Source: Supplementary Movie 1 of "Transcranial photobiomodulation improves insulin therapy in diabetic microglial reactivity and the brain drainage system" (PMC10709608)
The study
The authors make mice diabetic (type 1 model, alloxan) and test how diabetes, insulin and transcranial photobiomodulation (tPBM, 1267 nm laser light applied to the head) affect microglia, the brain's resident immune cells.

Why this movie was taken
It compares microglia around a laser-injured cortical microvessel in living CX3CR1-EGFP/+ mice, by two-photon imaging through an optically cleared skull. Green: EGFP in microglia. Red: Rose Bengal in the blood, which leaks out where a vessel is damaged. The laser-hit centre can also be autofluorescent. Stacks were taken every 3 min for 60 min; the acquired field was 133 × 133 µm. The file opens with a title card, CTR (intact control); the last frame shows seven panels, each stamped 60 min. Top: CTR, DM-1W, DM-2W, DM-3W (diabetic for 1, 2, 3 weeks). Bottom: DM+I (insulin), DM+tPBM, DM+I&tPBM (both), each treated for 7 days from week 2, so compared with DM-3W. No scale bar is visible in the frames seen.

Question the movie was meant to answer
How do microglia behave around an injured vessel over an hour, and does this differ between groups?

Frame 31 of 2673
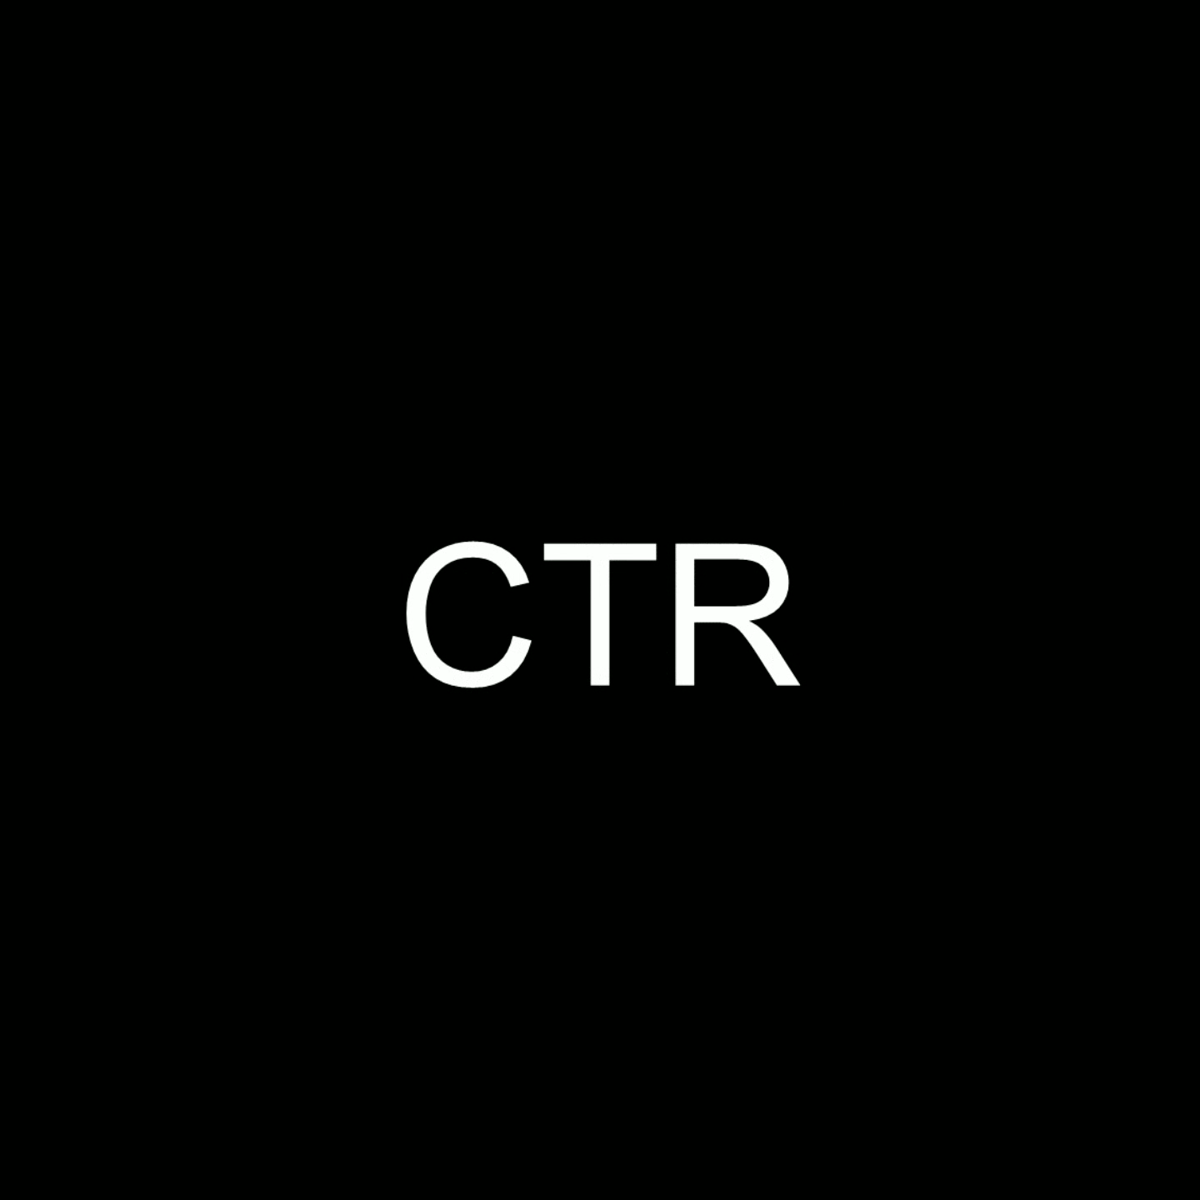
The system is the neurovascular unit of the living mouse cortex: a microvessel whose endothelial wall, with pericytes and astrocyte endfeet, keeps plasma out of the brain tissue, and the microglia that patrol around it. In healthy brain, microglia hold their cell bodies nearly still while fine processes extend and retract over minutes, sampling the tissue. From other work, damaged cells release ATP, which is converted partly to ADP; microglia sense it through P2Y12 receptors and steer their processes toward the source within minutes, wrapping it and helping to seal a leaking vessel. Cell bodies usually move much later, if at all.

Here a laser will breach one vessel. EGFP, expressed from the Cx3cr1 locus, will show microglial shape, and Rose Bengal will report the plasma dye and any leak, although autofluorescence at the burn could mimic microglial signal there. The experiment asks whether diabetes weakens this directed response, and whether insulin, tPBM or both restore it.

The current frame is only the card announcing CTR, the intact control, so no cell or vessel is visible and their state cannot be judged. This non-diabetic response will be the reference for the other groups.

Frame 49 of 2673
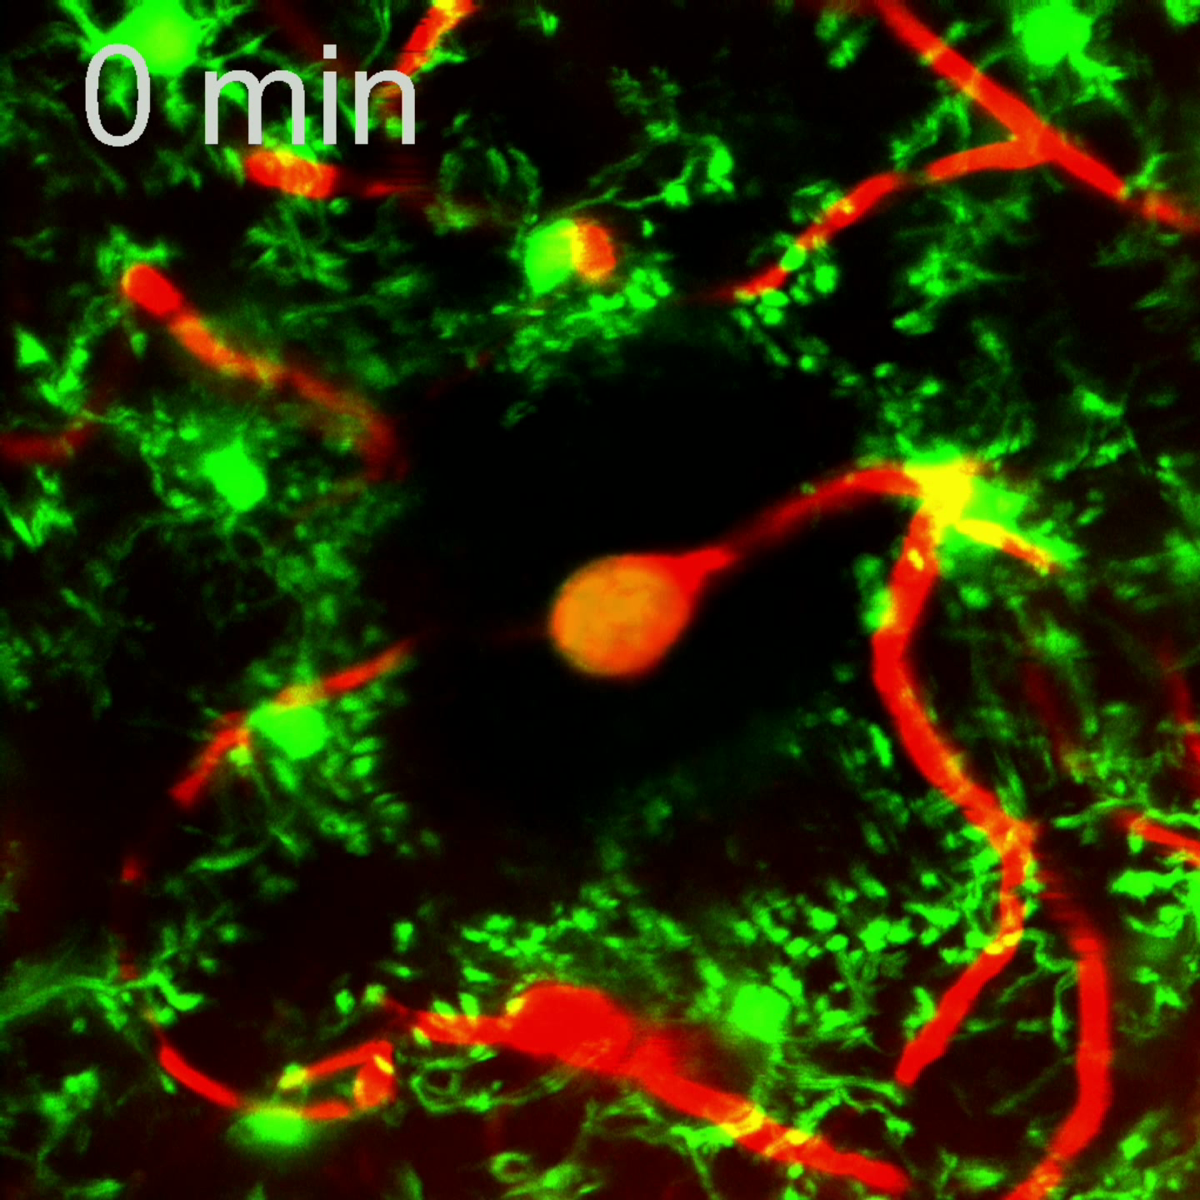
The vessel is already injured at 0 min, and the control microglia appear to have started responding. The laser-hit capillary ends in a rounded mass that carries both Rose Bengal and green-channel signal. Its smooth, even fill suggests burn autofluorescence with trapped plasma dye rather than arrived microglia. Dye is nearly absent just beyond the mass, where the vessel seems to resume, so flow is probably blocked there by coagulation or clot. No broad dye cloud spreads into the tissue, so any leak looks local so far.

Around the burn lies a zone almost empty of EGFP. Local processes may have been destroyed or bleached, or have withdrawn. Surrounding microglia keep their cell bodies at a distance, several beside vessels, while many lesion-facing processes carry swollen tips at the zone's edge. Such bulbous tips typify processes steering up an ATP/ADP gradient through P2Y12, so recruitment probably began before this first stack; one time point cannot show movement.

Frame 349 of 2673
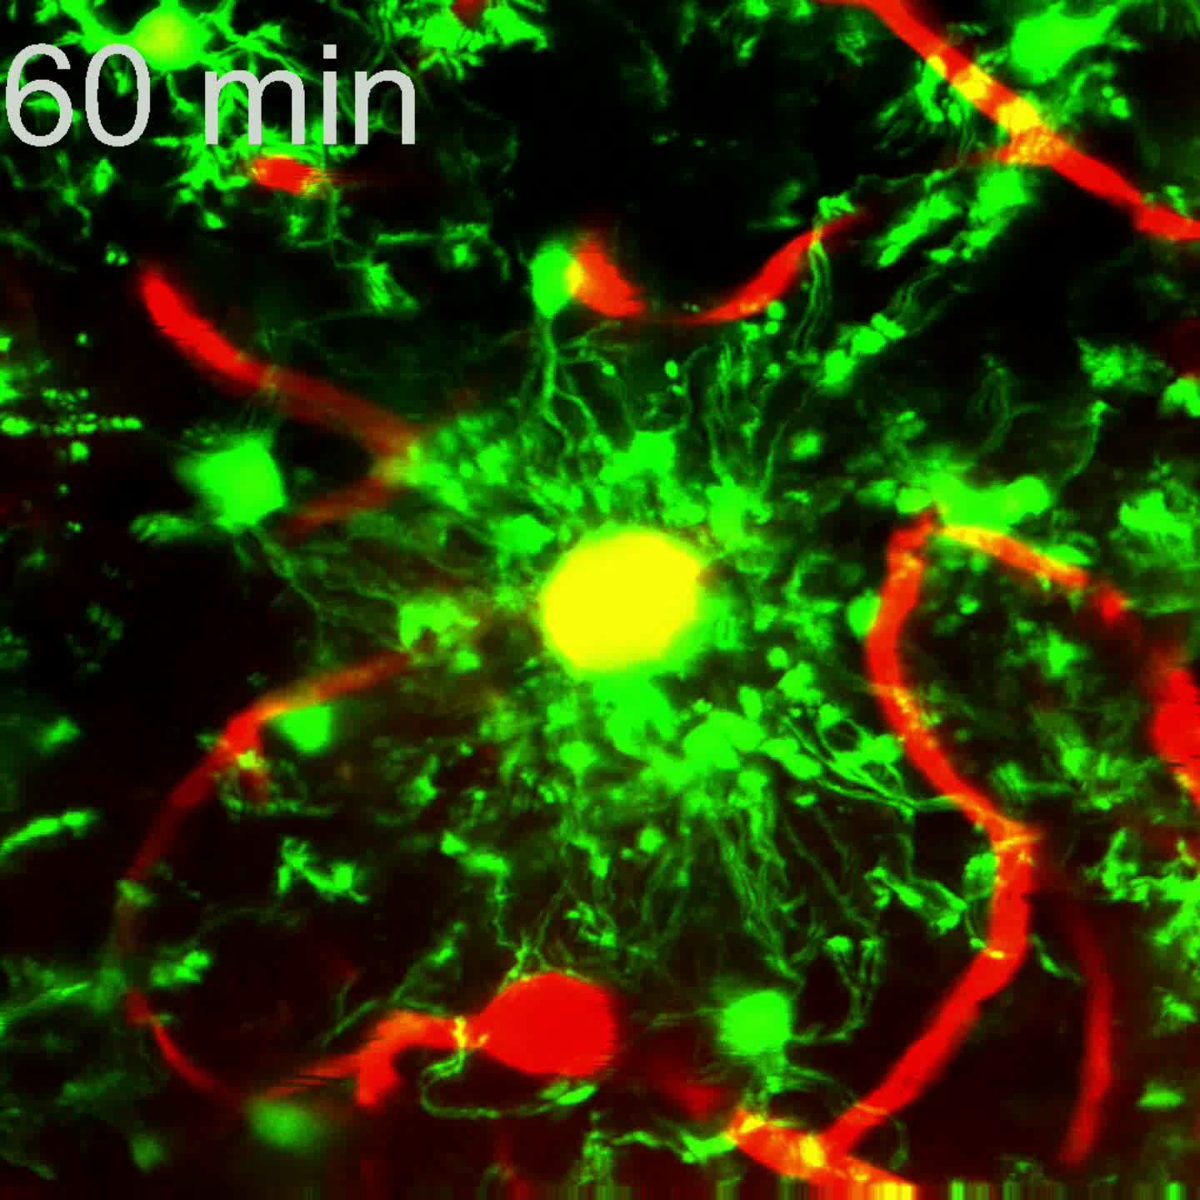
Control microglia converge on the injury by extending processes while their cell bodies stay put, which supports the earlier reading of the swollen tips. The ring of tips starts about 24 µm from the burn, is within 8 µm by 15 min and surrounds it by about 21 min. If the frame spans the 133 µm field, that is roughly 1.1 µm/min, close to the 1.2–1.6 µm/min reported for damage-directed processes in healthy cortex (PMC6513965) and compatible with P2Y12-guided chemotaxis, though no receptor is tested here.

After about 30 min, arrival slows. Tips broaden and cluster around the burn, trailing long radial stalks to cells such as the one above the lesion, whose far-side territory now looks sparse. Several microglia have thus polarised, probably giving up local surveillance to build a barrier that contains debris.

The core's green-channel signal rises first at its rim, then throughout by about 36 min. Wrapping could contribute, but the smooth, saturated fill suggests autofluorescence too. A very faint Rose Bengal haze gathers around the burn from 6–12 min, before the tips arrive, perhaps a slight leak, although it only reaches the level of the surrounding background. The capillary stump beside the core loses dye between 9 and 21 min, probably as occlusion extends, although focal drift is possible.

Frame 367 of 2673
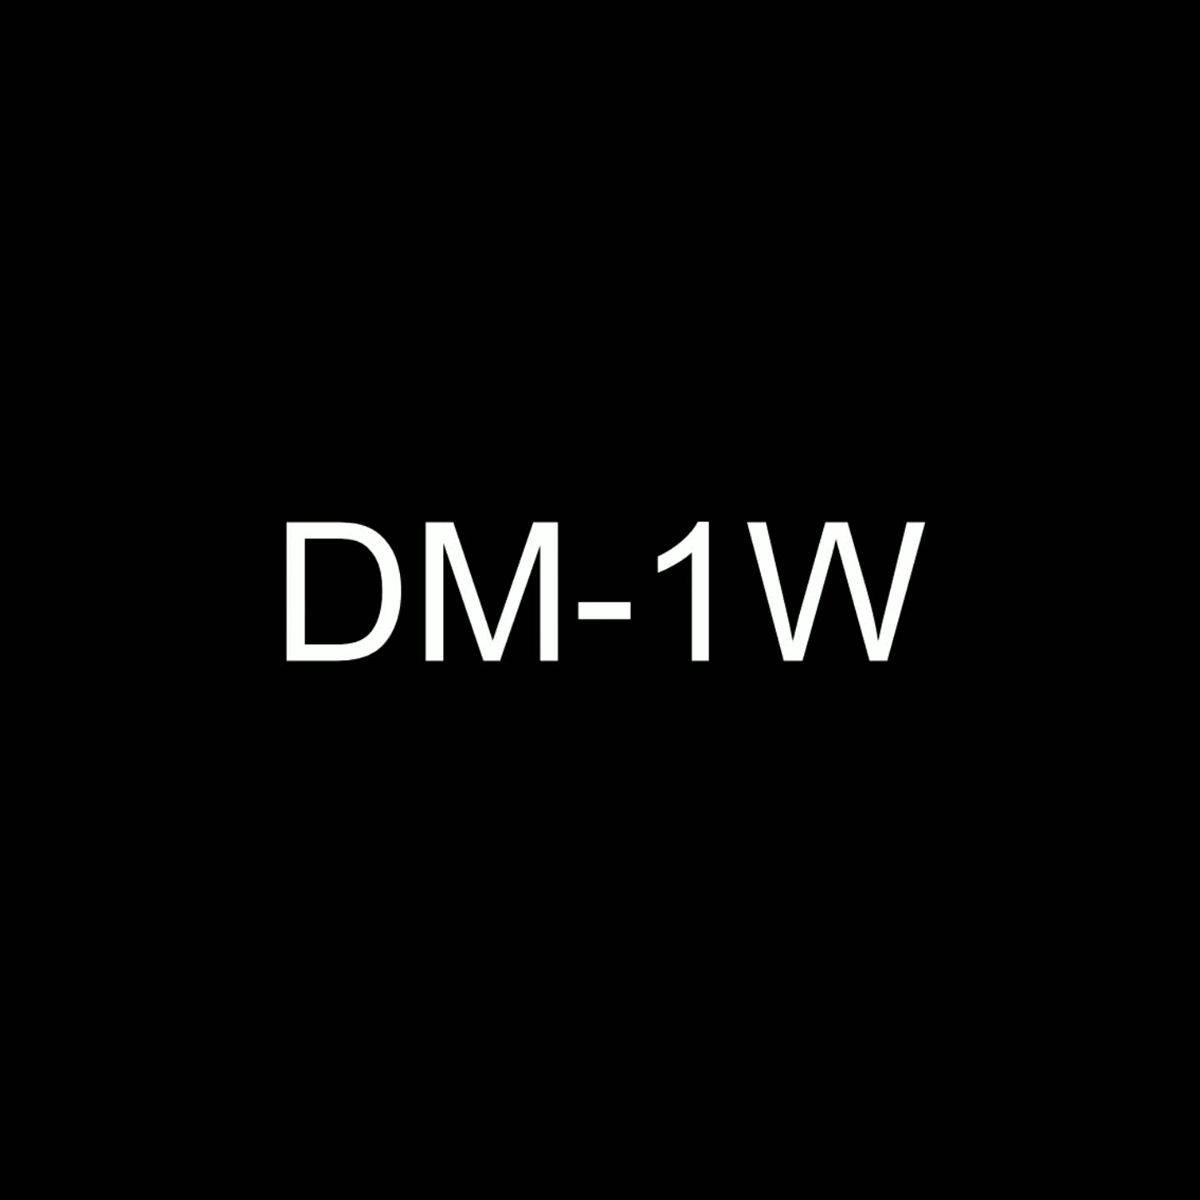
The control microglia show no further change: the 60 min image is simply held, so their endpoint is a dense collar of process tips around the burn, with cell bodies still outside it and no broad plume of Rose Bengal in the tissue. The movie now switches to a different animal, one week diabetic, and no cell is visible yet.

Alloxan is known to enter pancreatic beta cells through GLUT2 and kill them by oxidative damage, so insulin falls and blood glucose rises. In other work, sustained high glucose stresses endothelium and can push microglia toward an inflammatory state. One week may be too short to blunt process chemotaxis, or it might even prime it, so either outcome is possible. The useful tests are the resting arbor, the speed of tip advance, the completeness of the collar and dye leakage, bearing in mind that burn size may differ between animals.

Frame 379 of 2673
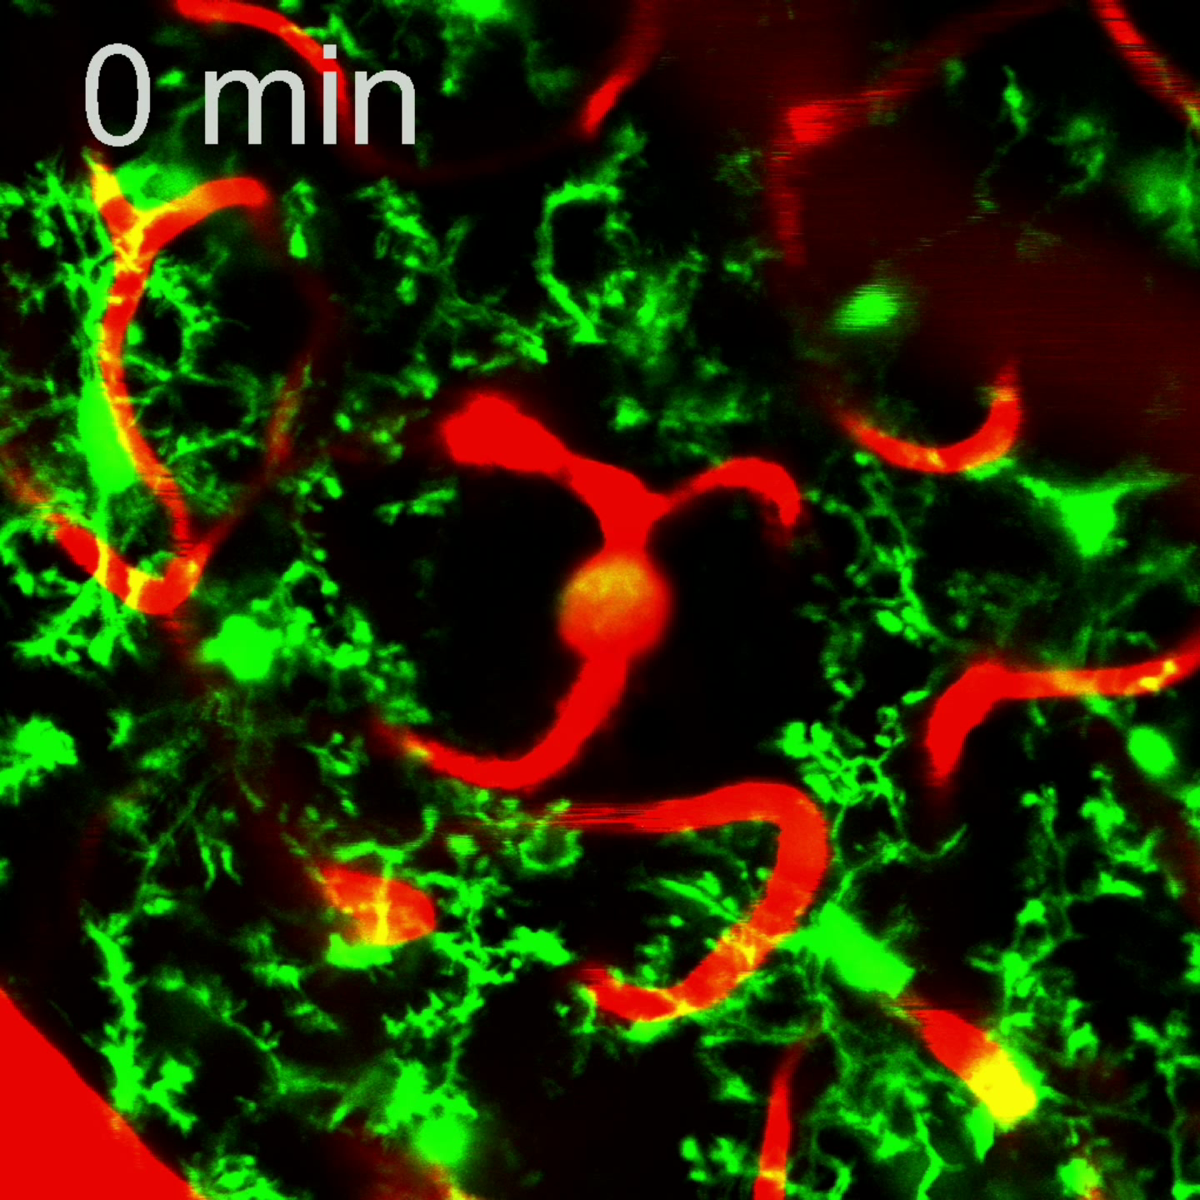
One week into diabetes, the microglia still look ramified and appear to have begun sensing the injury by this first stack. Several cell bodies sit against capillaries, and swollen process tips cluster at the edge of an EGFP-poor zone around the burn, most clearly below and to either side. As in the control, these tips suggest P2Y12-guided recruitment, but only later stacks can show whether they advance, and the empty zone could also reflect local loss or bleaching.

The injured capillary differs from the control's: Rose Bengal fills it on both sides of the rounded mass, up to the branch point. Its fill is uniform, whereas a neighbouring capillary shows streaks typical of passing red cells, so plasma may be stalled around a clot, though flow is not measured. The dye bulges locally without spreading into tissue, suggesting a contained leak or ballooned wall. The weaker, smooth green-channel signal in the mass is probably autofluorescence. The faint, streaked dye farther away probably comes from an out-of-focus larger vessel.

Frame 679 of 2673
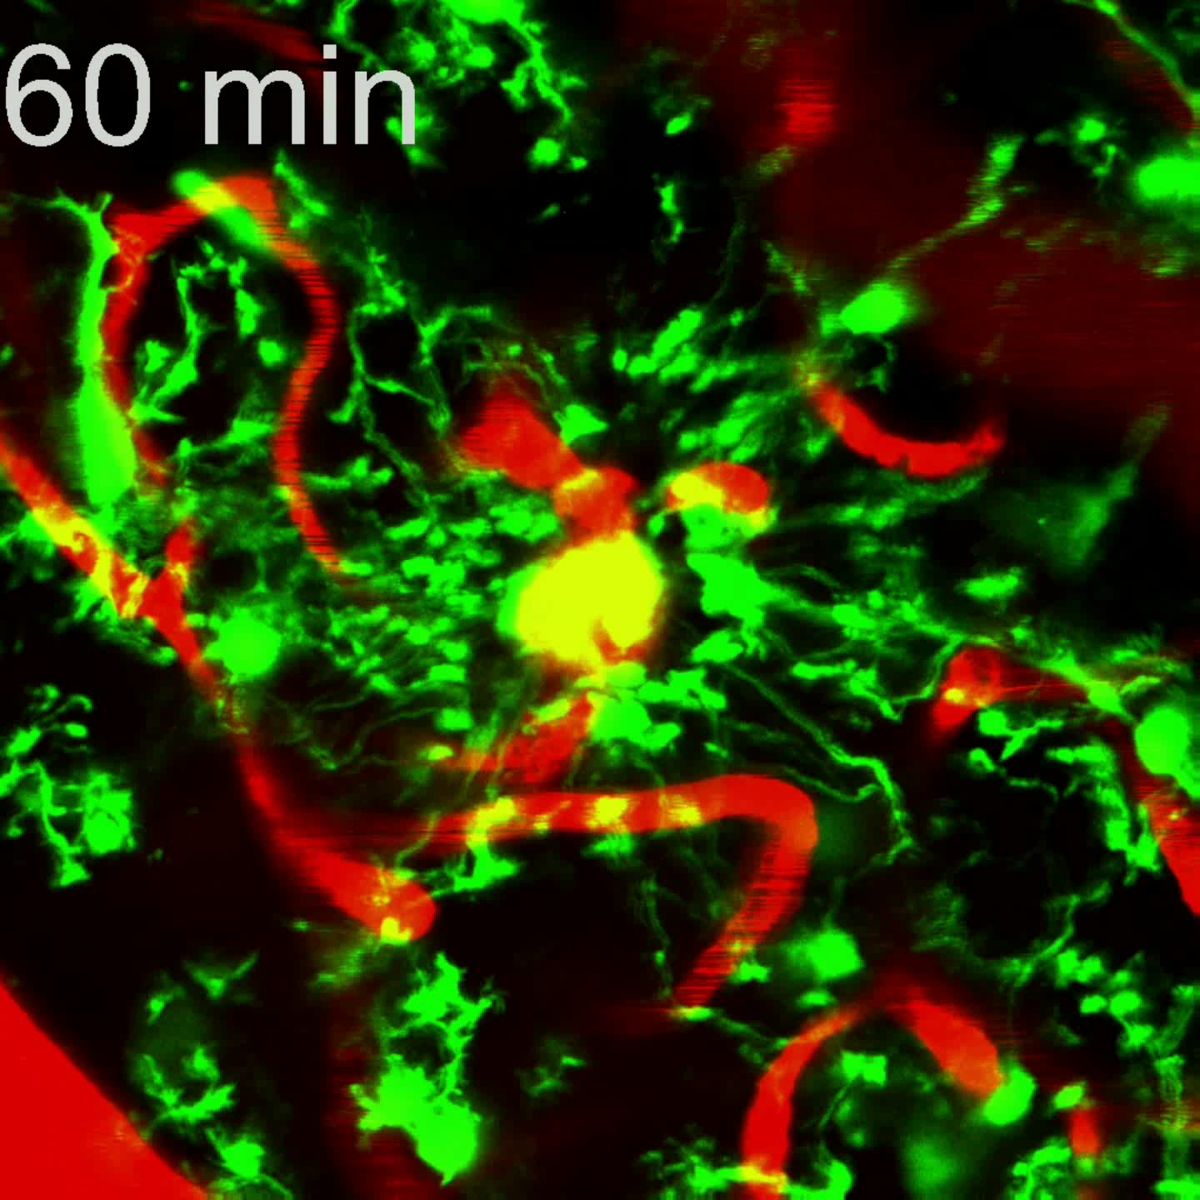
One week into diabetes, the microglia still mount a full directed response: processes converge on the burn while identifiable cell bodies, such as the one beside the lesion, stay put. The tip front starts slowly, is midway inward by 18 min, touches the lower side of the mass from about 24–30 min and surrounds it by about 33–36 min, some 12 min later than in the control. The empty zone is no wider than the control's, about 20 against 24 µm, so the mean advance is only about 0.6–0.7 µm/min against roughly 1.1. Chemotaxis or process extension may therefore already be slower, although one animal with a differently shaped burn cannot establish this.

Tips spread along the injured capillary before closing on the core, whose green-channel signal stays dim until about 27 min, then brightens patchily by 39 min with a rim outside the dye. This timing favours process wrapping more than my earlier emphasis on autofluorescence, which probably explains only the initial glow.

By 60 min, tips have thickened into clumps, leaving sparse territory behind. Dye in the injured branches shortens and breaks up, probably from clotting or compaction, though focus drifts. No plume spreads, and the streaked neighbouring capillary appears still perfused.

